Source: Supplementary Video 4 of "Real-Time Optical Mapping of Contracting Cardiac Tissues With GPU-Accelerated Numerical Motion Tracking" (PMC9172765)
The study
The authors test five open-source GPU motion-tracking algorithms on fluorescence videos of contracting hearts and heart-cell cultures, and on synthetic videos.

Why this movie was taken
It is the mouse example. An isolated mouse heart in sinus rhythm, without drugs that stop contraction, is stained with the voltage dye Di-4-ANEPPS (grey; fluorescence falls when tissue depolarises). It was filmed at 500 frames per second with a Basler camera and cropped to 200 × 200 pixels. Tracking used the Farnebäck algorithm. Two panels sit side by side. The opening frame is labelled "Original Recording" (left) and "Motion Compensated" (right); the last frame is labelled "Normalized Original" and "Normalized Tracked". Normalized means each pixel is rescaled over time, so grey levels are relative and the background is noisy. No clock or scale bar; playback speed is not stated.

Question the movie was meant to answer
How do the heart's movement and the brightness patterns on its surface compare between the left and right panels, before and after normalization?

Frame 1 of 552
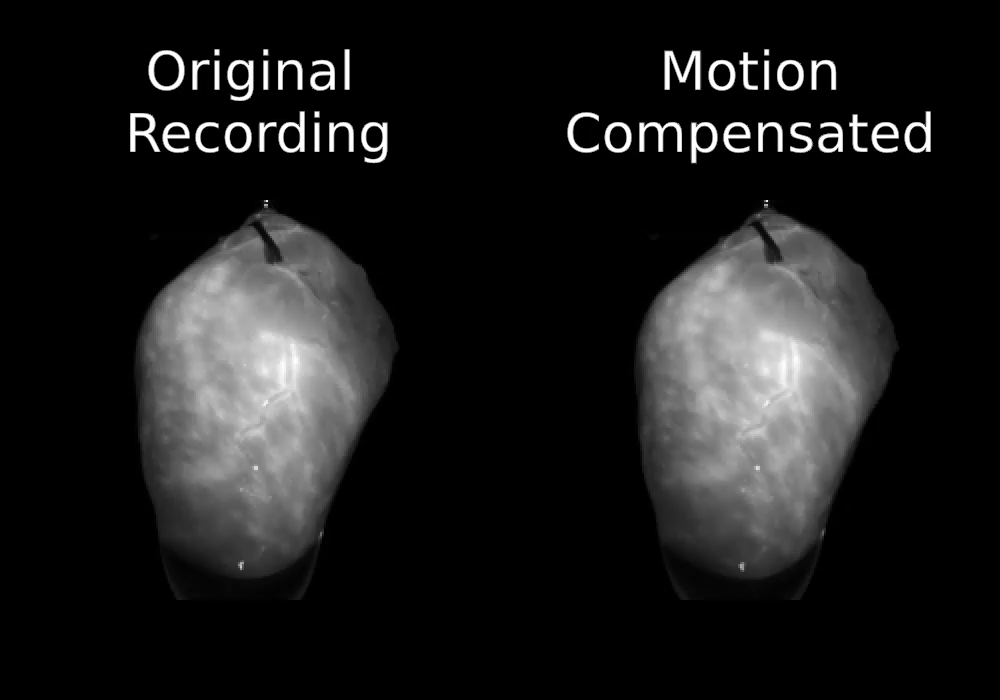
This is a whole mouse heart, isolated but still beating, with its base at the top and its blunt apex at the bottom. Ventricular muscle makes up most of the visible wall; the dimmer lobe beside the base is probably an atrial appendage or part of the other ventricle, and the branching line across the mid-wall is probably a coronary vessel. In sinus rhythm, the sinoatrial node normally fires first, the atria follow, and after the atrioventricular delay the His-Purkinje network excites the ventricles within milliseconds. Each myocyte's depolarisation opens calcium channels, calcium release from the sarcoplasmic reticulum engages the myofilaments, and the wall shortens and twists.

Di-4-ANEPPS sits in the myocyte membranes and dims by only a few percent on depolarisation. Because contraction has not been blocked, tissue of uneven brightness will slide past each pixel and can swamp that voltage signal. The experiment asks whether tracking the wall can separate the two.

For now the patchy fluorescence mostly reflects dye loading, illumination and anatomy, so this single frame cannot reveal whether the ventricles are resting or excited. The heart has essentially the same shape and pattern in both panels, as expected if this frame is at or near the tracking reference.

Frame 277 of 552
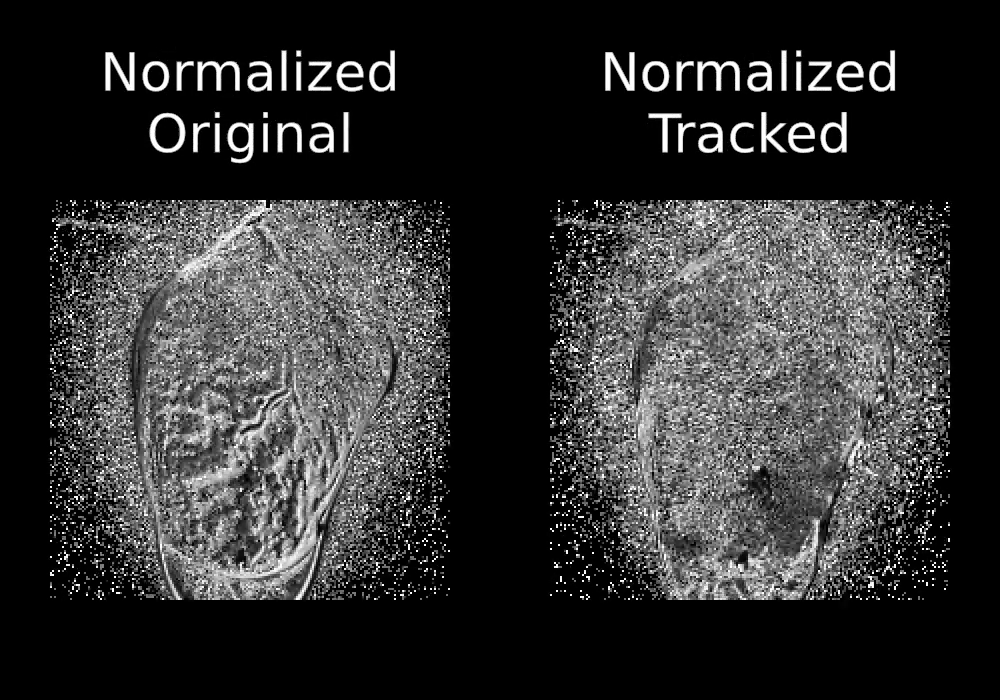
The ventricles contract and relax three times over this interval, with the wall furthest displaced near frames 49, 145 and 242, so one beat takes about 97 frames. In the original recording, the lower wall swings toward its free margin and lifts toward the base, by about 5% of heart length in all, then returns. The base, probably held by its mounting, hardly moves. Tracking removes most of this swing; the highlights near the apex shift instead because reflections do not travel with the muscle.

Normalization now exposes how much of the signal is mechanical. In the original, the lower ventricle looks embossed: vessel and mottled staining appear as paired light and dark ridges, because moving muscle carries uneven dye past each point. The smoother base fits its smaller movement. After tracking, most ridges vanish, leaving noisy, nearly uniform ventricle with a diffuse dark area on the lobe-side wall near the apex. That wall already dims and brightens smoothly with every swing in the compensated recording, so its shade here is probably lighting on a turned surface rather than depolarisation. The small darkest spot sits where the highlight was, so it is probably artefact, as are the residual edges.

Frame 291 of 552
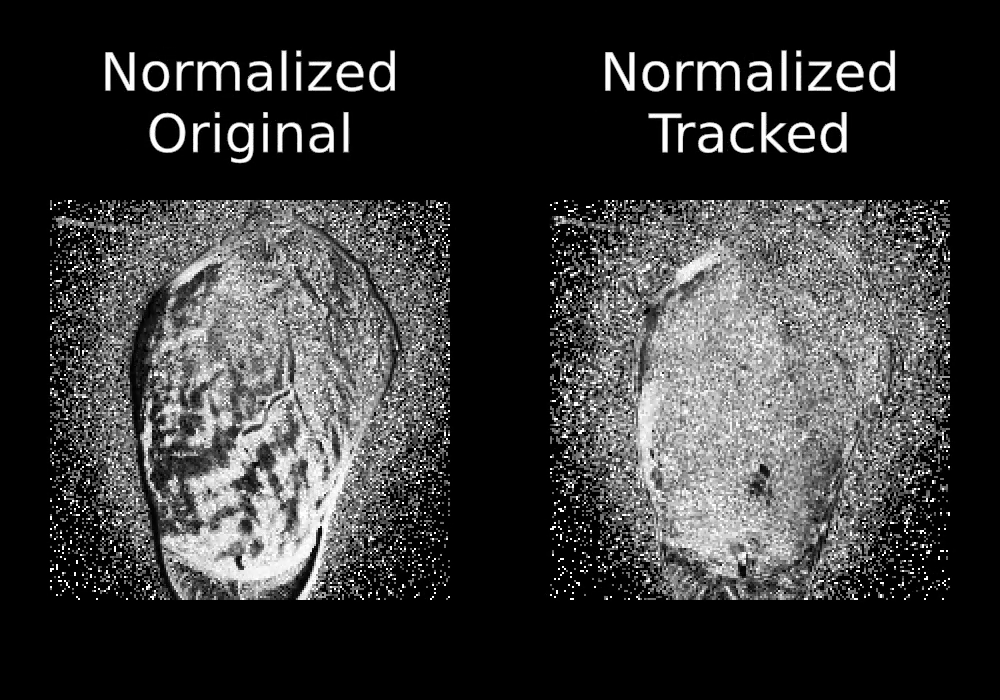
The ventricles finish filling and come to rest while still electrically quiet. The original's wall drifts slightly further toward the dimmer lobe until about frame 287, then stays almost still, as expected of relaxed muscle at the end of diastole. Its patches, bright apical band and dark free margin strengthen as the wall settles at this end of its travel; no new contraction is under way.

In the tracked panel, Di-4-ANEPPS fluorescence seems to rise across the lower and middle wall, with the base following within a few frames. With this dye, that could suggest repolarisation sweeping from apex to base. However, tracked fluorescence over most of the ventricle was steady within a few tenths of a percent at the same moments when the recording was shown without normalization. The step is therefore probably produced by rescaling each point against a short stretch of time around it; this group has used sliding-window normalization before (PMC6224482).

The shaded area near the apex fades but never clears, as expected of lighting on a turned surface. The fixed dark spot still looks like artefact.

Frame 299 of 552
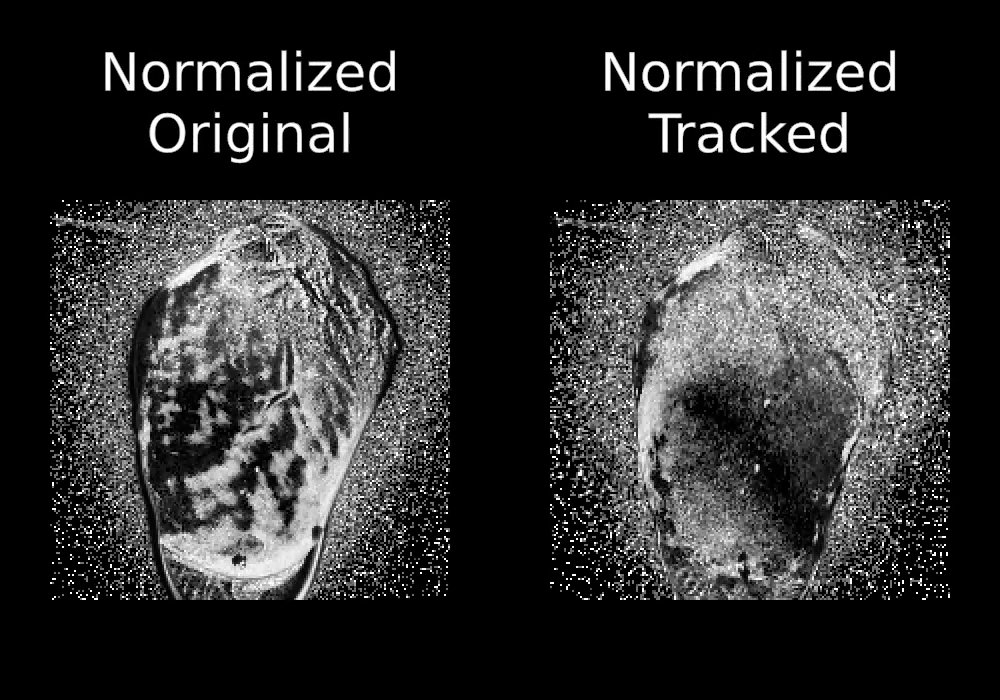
A wave of depolarisation now crosses the ventricles. In the tracked panel, the lower wall on the free-margin side darkens abruptly at frame 298. One frame later the darkest band lies higher and extends diagonally to the opposite apical margin, while tissue behind it has partly brightened again and the base is still bright. In mouse hearts in sinus rhythm, the wave usually reaches the left ventricular surface first near the apex and less often higher on the free wall (PMC7957598), so a His-Purkinje breakthrough low on this wall is likely. A sodium-driven upstroke followed by fast early repolarisation would explain the narrow front, and such a front supports the stated dye polarity.

The shading along the wall beside the dimmer lobe deepens beforehand without a front. Unscaled fluorescence there was steady before the wave, so rescaling explains it better than early local activation.

The original panel's strong relief also precedes the wave, although the wall has been nearly still for about ten frames. It therefore shows relaxed, filled ventricle held at one end of its travel, not contraction. There, dye displacement hides the front's shape, with only deeper mid-wall darkening visible.

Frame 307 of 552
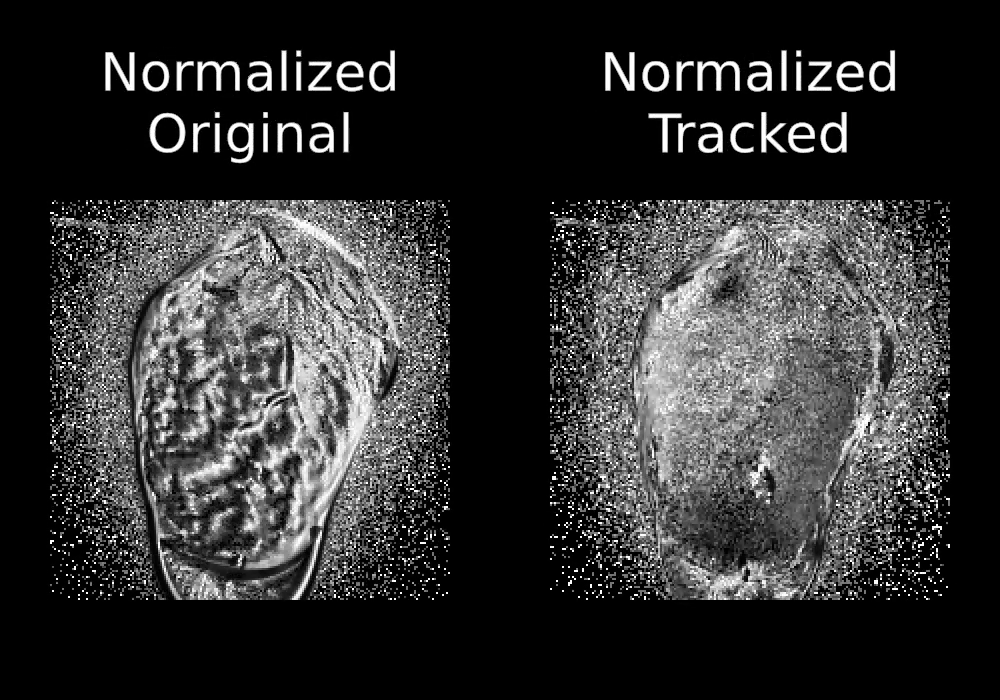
The depolarisation wave completes its sweep, and the ventricle then begins to move. In the tracked panel, the dark front reaches the upper wall near the base within about three frames, and the muscle behind it brightens almost at once, from the side activated first. That fits sodium-driven excitation followed by fast potassium-driven early repolarisation. If movie frames match recorded ones, crossing took about 6 ms, plausible for a mouse ventricle.

Only as this front fades does the original's relief change markedly: broad patches break into finer ridges, and the bright apical band and dark free margin give way. This delay fits calcium release and myofilament activation following voltage, and supports reading the earlier strong relief as filling. The dimmer lobe's rim also reverses from dark to bright, perhaps because it is relaxing or being pulled by the ventricle.

Apical muscle darkens again while most of the wall brightens. This is more likely changing illumination as the apex moves than a second activation, though slower repolarisation could contribute. The growing speckle above it is probably a reflection artefact.

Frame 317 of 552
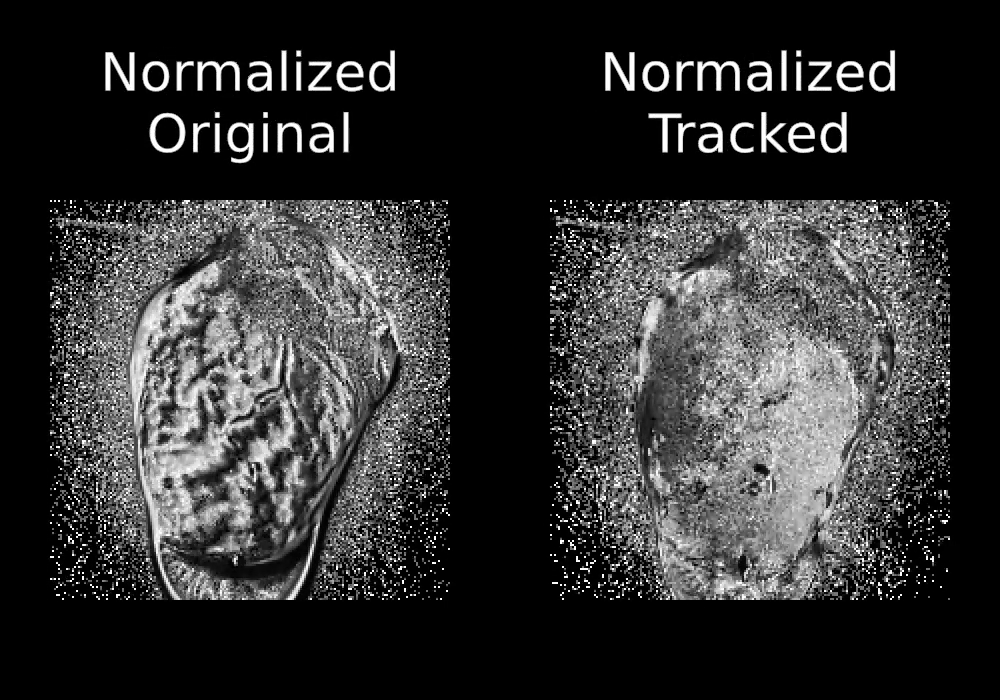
The ventricles move into active contraction while much of the wall loses its early voltage signal. The wall passes the midpoint of its swing toward the free margin around frames 310–312, and the original's relief is reorganised and partly reversed across the mid-wall, as expected when calcium-activated myofilaments shorten muscle after its electrical upstroke.

In the tracked panel, a dark arc appears at frame 310 along the upper ventricular boundary, spreads toward the dimmer lobe by frame 311 and is fading at 312. A dark area forms in the same place in the original, so a tracking error is unlikely. This is a brief depolarisation-like signal, but the ventricular front had stopped at this boundary some eight frames earlier. Late ventricular muscle would need slow conduction; basal or atrial tissue firing separately is the other possibility.

The apical darkening clears more slowly. Meanwhile the free-margin side dims and the lobe-side wall brightens. This broad opposing gradient has no sharp front and grows with the wall's displacement, so twisting muscle changing its angle to the light explains it better than another activation. Lobe-side repolarisation could contribute. Illumination effects of this kind cannot be removed by tracking (PMC6224482).

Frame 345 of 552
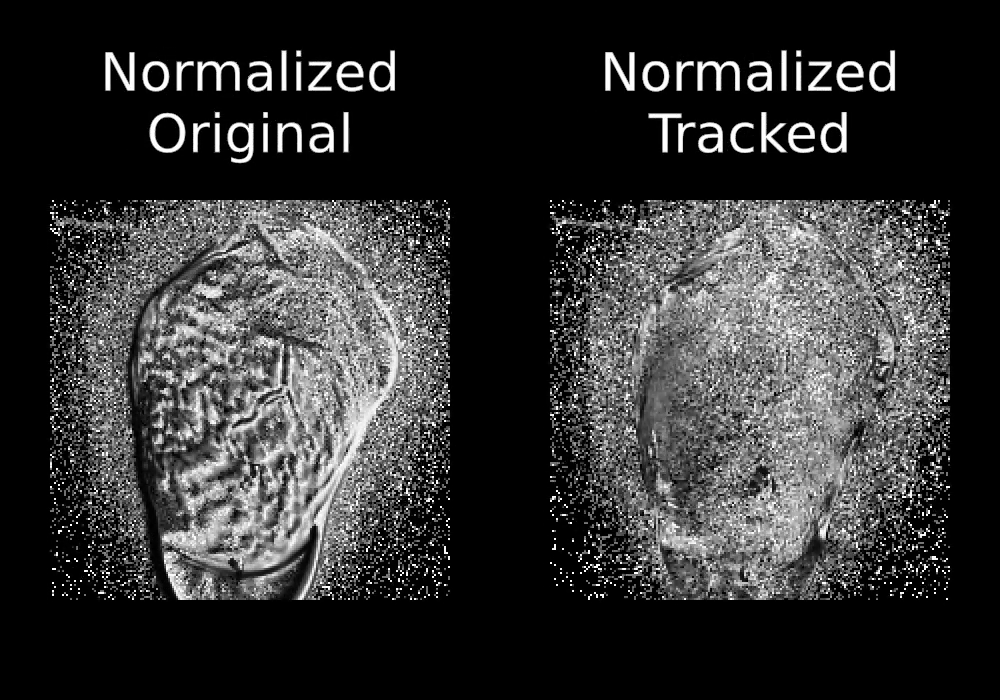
The ventricles reach peak contraction, then relax and begin to refill. The wall stands at its greatest displacement from about frame 320 to 329, centred near 325. That is roughly 27 frames after depolarisation reached the lower wall, or 54 ms if movie frames match recorded ones. A quarter of the swing is recovered by frame 336 and about half by the end of the interval. This fits sarcoplasmic reticulum calcium reuptake and cross-bridge release, with recoil fastest at first.

The original panel's mid-wall relief strengthens to a maximum at peak displacement, drops by half and then returns weakly as fine ridges. It falls sooner than the wall returns, because normalization is relative to neighbouring times; relief strength is not a direct measure of tension. The free margin turns dark and the lobe-side edge bright as the wall moves back.

In the tracked panel, the base and free wall darken while the lower lobe-side wall brightens, and both then fade. The lobe-side brightening exceeds the size of the voltage dip and follows wall position, so turning tissue under fixed light explains most of it. No sharp second wave appears. The dimmer lobe's outer edge moves outward as the ventricle recoils, perhaps because it is filling or being released from ventricular pull.

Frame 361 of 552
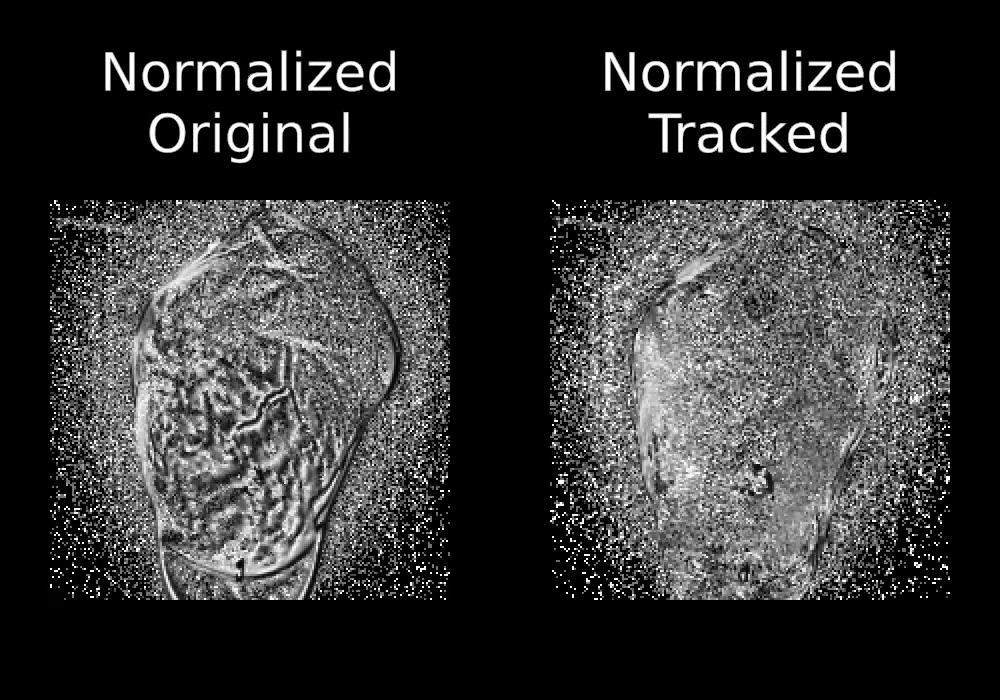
Basal tissue beside the dimmer lobe fires a brief signal while the ventricle is still slowly refilling. In the tracked panel, a dark patch appears at the base at frame 358, is largest at 359 and has mostly faded by 361. The original darkens at the same place, and the base hardly moves then, so a tug or tracking error is unlikely. The patch overlaps the arc of frames 310–311, yet this time no ventricular wave precedes it. Tissue that dims twice, 48–49 frames apart, while the ventricle fires once is probably not ventricular. Atrial muscle at the base is the best candidate; this view alone cannot identify it.

The ventricular wall keeps drifting toward the lobe side without reversing, more slowly as it approaches frame 360. The free margin's change from dark to bright is therefore a change in relative scaling, not a swing back. The lobe's rim turns from bright to dark as its outer edge retracts. That retraction begins before the basal signal, so it cannot be taken as atrial contraction triggered by it.

In the tracked panel, the free wall gradually brightens while the lobe-side wall dims. This slow reversal, without a front, favours muscle turning back under fixed light over repolarisation.

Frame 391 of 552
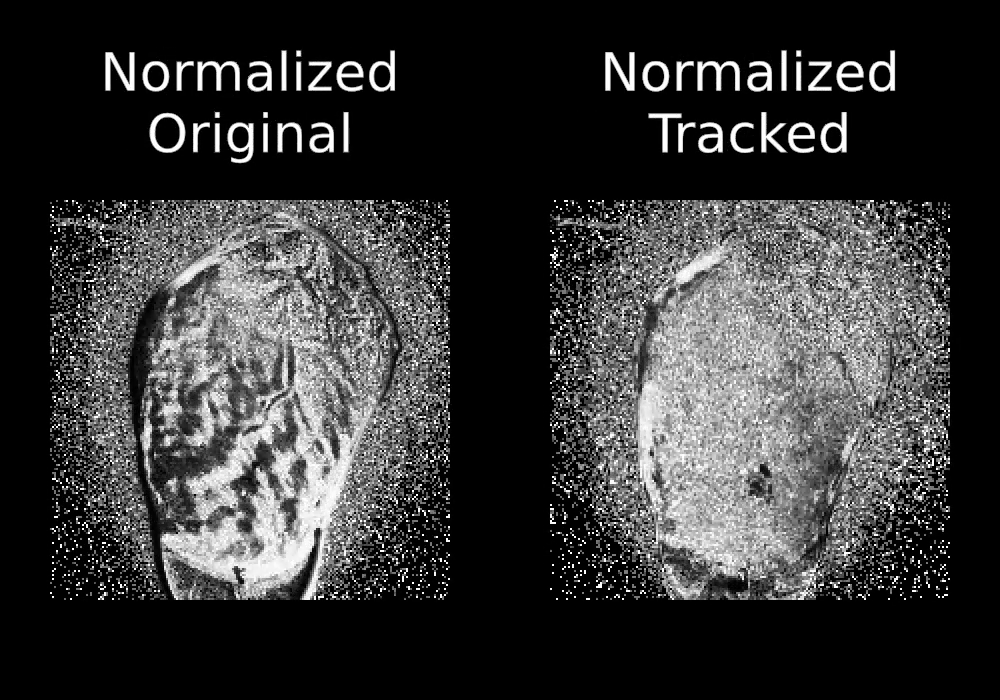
The ventricles complete their late filling and settle into end-diastole. The original's wall had almost stopped drifting by frame 360. It then moves faster toward the lobe side, most clearly over frames 370–380, and is nearly still by about 387. This renewed movement begins within about ten frames of the basal signal at 358–360, so atrial contraction pushing in a last volume of blood is a reasonable explanation, although atrial pressure was not recorded.

The original's patches, bright apical band and dark free margin strengthen as the wall reaches this end of its travel and then persist while it is still. They show displacement of relaxed muscle, not active shortening.

In the tracked panel, the ventricular wall brightens first in its lower and middle part and then at the base within about five frames. This resembles the step at frames 278–281, 97 frames earlier, and again it has little counterpart in the unscaled recording of the same moments, where most of the wall changes little. Rescaling against neighbouring times is therefore a better explanation than apex-to-base repolarisation. Shading along the lobe-side wall deepens late without a front, also more likely scaling than early activation. No depolarisation wave has yet crossed the ventricle.

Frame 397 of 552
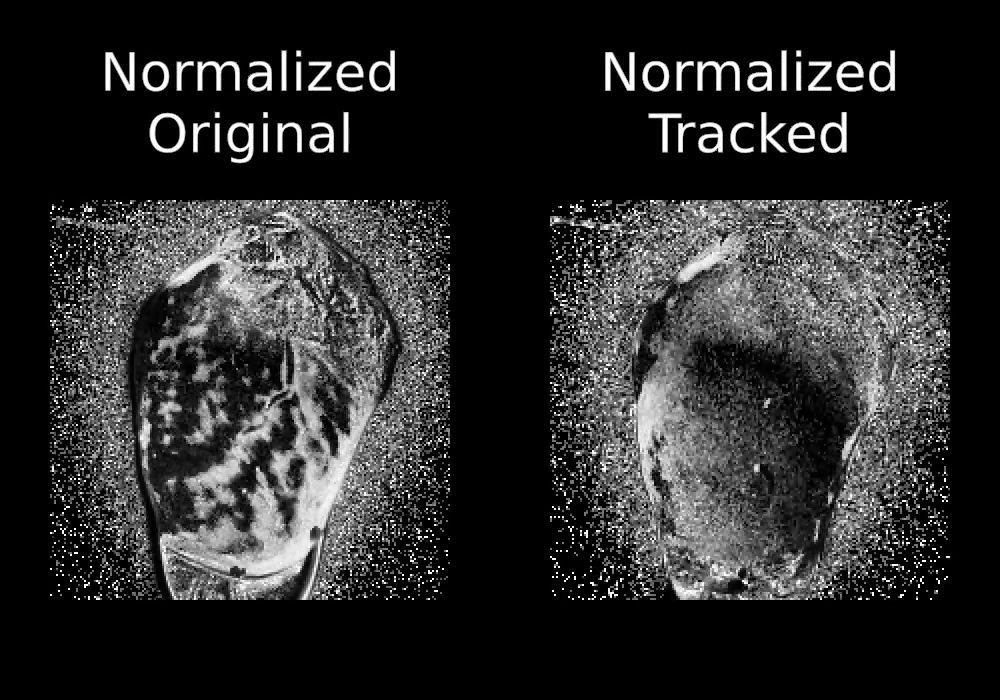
The ventricles now depolarise in a wave from low on the wall toward the base. In the tracked panel, Di-4-ANEPPS dims faintly on the free-margin side of the lower wall at frame 394, then forms a sharp dark band there at 395. The band next runs diagonally to the opposite apical margin, then at 397 arches across the upper wall, leaving the base brighter and not yet crossed. Free-wall muscle, excited first, brightens first behind it, consistent with fast potassium-driven early repolarisation.

Frames 395 and 396 repeat the front at frames 298 and 299, exactly 97 frames earlier: 194 ms per beat if frames match. The same route suggests a stable low breakthrough through the His-Purkinje network. The front follows the basal signal of frames 358–360 by about 37 frames, or 74 ms. If that signal was atrial, atrioventricular conduction is slow compared with the 47 ms mean PR interval reported for isolated mouse hearts (PMC10663365).

In the original, strong relief precedes the wave and barely changes beyond mid-wall darkening, so little new movement has begun. The wall has been almost still since about frame 387, which fits a filled, relaxed ventricle waiting for excitation.

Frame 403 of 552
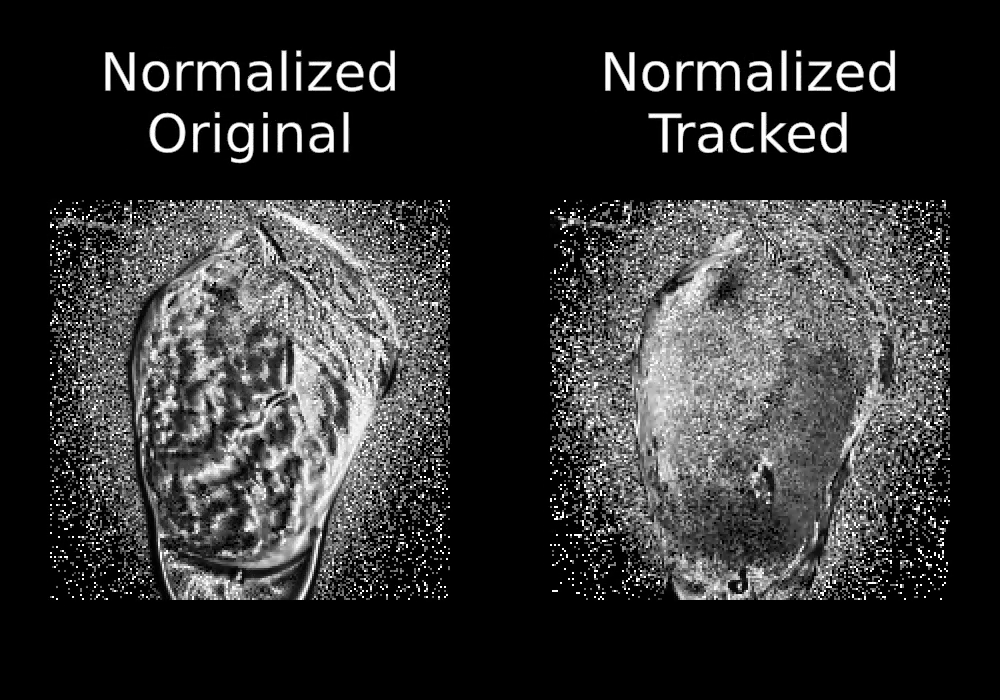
The depolarisation wave reaches the upper ventricular wall, and contraction begins just behind it. In the tracked panel, the Di-4-ANEPPS minimum moves in one frame to an arc running from the upper free margin, near the base, to the lobe-side margin, then largely fades in the next frame. Free-wall muscle, excited earlier, stays brightest, while later-activated lobe-side muscle remains dimmer, as staggered early repolarisation would predict. The fading is abrupt in the unscaled recording of these moments too: the middle and upper wall dim by about 3% and recover roughly half of that within three frames, or 6 ms if frames match. Rescaling therefore did not create the fast recovery, which fits the strong transient potassium currents of mouse myocytes.

In the original panel, broad patches start to soften as the front fades, then break into fine ridges over the next few frames. The bright apical band dims, and the dimmer lobe's rim turns bright. This repeats the previous beat's order, voltage before movement, supporting calcium-triggered shortening after late filling.

Apical muscle again darkens gradually without a travelling front, favouring changing illumination. A small dark patch near the base also grows; delayed local activation is possible, but its fixed position beside a moving edge makes a motion artefact more likely.

